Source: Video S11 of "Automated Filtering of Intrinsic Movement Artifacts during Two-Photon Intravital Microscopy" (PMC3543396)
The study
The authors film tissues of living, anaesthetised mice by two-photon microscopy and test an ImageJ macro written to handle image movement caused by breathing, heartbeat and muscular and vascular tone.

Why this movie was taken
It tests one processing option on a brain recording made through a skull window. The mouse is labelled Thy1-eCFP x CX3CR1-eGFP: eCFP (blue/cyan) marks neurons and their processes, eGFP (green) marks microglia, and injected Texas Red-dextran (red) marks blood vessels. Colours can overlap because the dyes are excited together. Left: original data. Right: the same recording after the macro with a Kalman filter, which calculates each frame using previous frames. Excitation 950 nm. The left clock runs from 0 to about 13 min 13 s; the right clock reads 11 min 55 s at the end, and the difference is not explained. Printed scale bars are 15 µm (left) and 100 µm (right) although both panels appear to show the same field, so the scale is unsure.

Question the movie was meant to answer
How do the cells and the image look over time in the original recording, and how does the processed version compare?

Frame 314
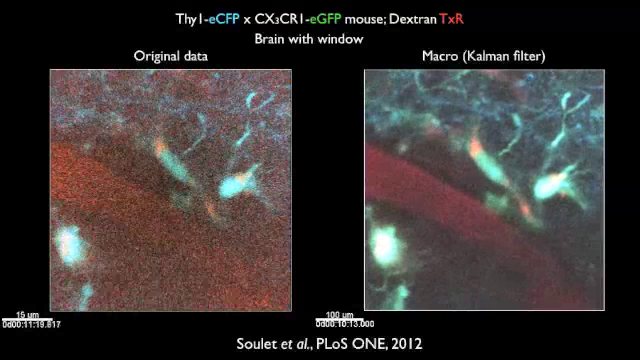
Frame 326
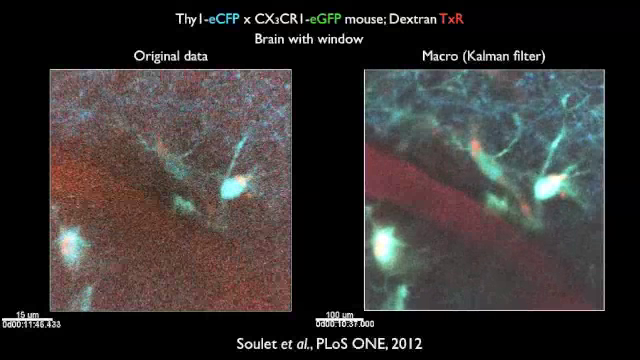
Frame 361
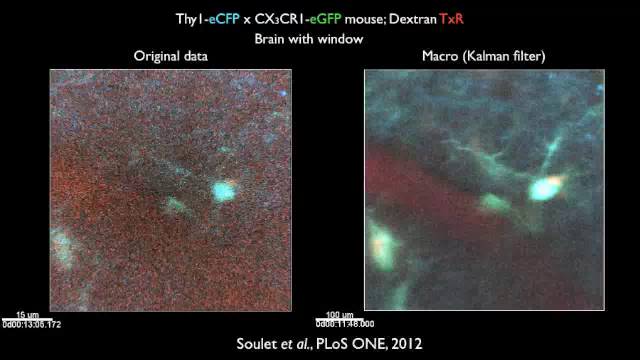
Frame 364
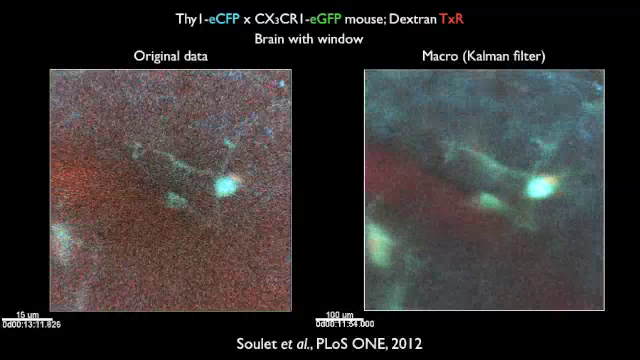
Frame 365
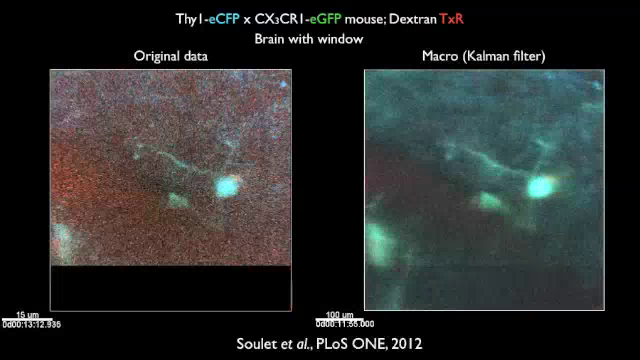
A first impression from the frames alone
The tissue retraces its slow depth drift in reverse within about 90 seconds, then probably overshoots the starting level. Seen: over the first 11.5 min the branched cell goes from long arms, to a broad hub, to an oval and then a rod. After frame 318 the order runs backwards. Frame 326 resembles about frame 117, frame 328 about frame 96, frame 339 about frame 75, and frames 349-360 about frames 32-53, when the thin arm to the bright cell was present. At frames 364-365 the hub is gone and only a thin arm with a hooked far end remains, a level not sampled before. Inference: this is an ordered reverse sweep through one stationary set of cells. It continues past the starting depth, which refines the earlier notes that described one step followed by a held level. The sideways offset is not reset, so depth and lateral movement have different causes or different mechanics. Operator refocusing, relaxation of the brain or window, and a change in vascular or muscle tone are all possible. The sweep could serve as an accidental depth stack for separating real process motion from focus change.

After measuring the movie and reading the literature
Brain view mostly snaps back after slow drift
After a slow eleven-minute change of view in one mouse-brain recording, four of five measured parts of the picture went most of the way back to their early look within about 13-20 seconds, which fits a refocused microscope better than a 90-second reversal by the tissue, although the cause was not recorded.

What cannot be tested comes first: there is no stage log and no calibrated depth, so the cause of this event is inferred. It is one event in one recording.

In the original panel the branched cell slowly loses its long arms and becomes a rod, while the bright cell gains a tuft. Four regions change together, which suggests a moving focal plane more than remodelling cells.

The reader was right that the change reverses in order. From frame 321 the branched cell matches frames 173, 145, 109, then 73-81, and its position on an early-to-late scale falls from 1.02 to 0.29 by frame 328. Four of five regions return most of the way. The fifth, the lower-left cell, stays at about 0.5-0.7. Sideways drift is not undone.

The proposed 90-second sweep is not there. The return takes 13-20 s with a sharp onset. For about a minute afterwards the view is roughly held: one region creeps further toward the start, two slip back toward the late view and one is flat. Frames 361-365 are a separate event, with a sideways jump of about 8 pixels, a smaller and rounder bright cell and a cut-off final scan. This view may lie beyond the start, but it does not continue the first movement.

Refocusing by the operator is the best explanation, at about 60%. It would restore depth but not sideways position. The authors' guide says that operators corrected pronounced z drift by hand, and Figure 10c marks the resulting plateaus. That plot is at 0.4 s per frame, so it is another recording, and no text or figure that I opened reports a refocus in S11.

Several measurements speak against a pure refocus. The lower-left cell returns only partly, the vessel remains narrower than at the start at two of four positions, and three of four regions settle with an exponential-like tail. Mechanical settling (about 23%) and a change in vascular tone or animal state (about 13%) therefore remain open. Whole-field matching also missed the return.

None of four other movies, at most three independent recordings, returns to an early view. The nearest known work is the source guide itself. PMC7318612 already matches single-plane frames to a calibrated depth volume, and PMC3101223 holds focus in hardware. Only the description of this instance is new. It is most likely a handling or focus artefact, useful as a warning that apparent cell-shape change in S11 should be checked at matched depth.

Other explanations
1) Mechanical release and settling of brain, window or holder, about 23%. FOR: sharp onset with roughly exponential settling, tau 3.1-4.0 frames or 7-9 s, in 3 of 4 regions; incomplete return of 1 of 5 regions suggests non-rigid movement. AGAINST: no lateral rebound; lands near the starting view.
2) Vascular tone or animal state, about 13%. FOR: vessel narrower after the step than before it at 3 of 4 columns (77 to 70, 82 to 63, 43 to 38 px) and wider at 1 (50 to 70); the authors label a different brain recording 'subtle motion artifacts from vascular tone'. AGAINST: a change of plane through a round vessel also changes its width; noisy edges; no pulse or repeat. Not excluded.
3) Genuine shape change of all cells, under 2%. AGAINST: 4 of 5 regions change together in seconds. It stays possible for the lower-left cell alone.
4) Splice or processing, under 2%. AGAINST: ordered intermediate views in the original panel; frame difference stays about 12-14 through the step.
5) Overshoot past the start at frames 361-365: about 55% that this view lies beyond the start (smaller, rounder bright cell, lost hub). Against: neuropil and branched projections end only at or slightly past the first frames, and motion blur and dimming also lower the match. It is not a continuation of the first movement: about a minute of hold and a lateral jump separate them.

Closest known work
PMC3543396 (source, opened): nearest. Its guide describes z drift and manual refocus giving plateaus; same class, not assigned to S11, and no match back to earlier views.
PMC7318612 (opened, passages): estimates z of single-plane frames in mouse V1 against a calibrated reference volume using Texas Red vessels; same idea as the proposed pseudo-stack, but calibrated and in awake mice.
PMC3101223 (opened, passages): sensor plus piezo objective holds the focal plane in moving tissue; same problem, solved in hardware, aimed at fast motion.
Left as new: only the description of this event in S11.

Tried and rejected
Whole-field matching failed to find the return: it picked frames about 302 for most of frames 325-355, so the result rests on regional tests. Small body near the vessel: unstable matches. Fixed-box threshold centroids: clipped, not used. Vessel width: inconsistent between columns. Claim of a flat plateau narrowed to an approximate hold after a check. Earlier statement that the lower-left cell does not retrace narrowed to partial return. Clock mismatch: 792.9 s / 715 s = 1.109 and 7.763 s = 7 x 1.109 at frame 11, so the right clock probably counts 1 s per source frame (inference).

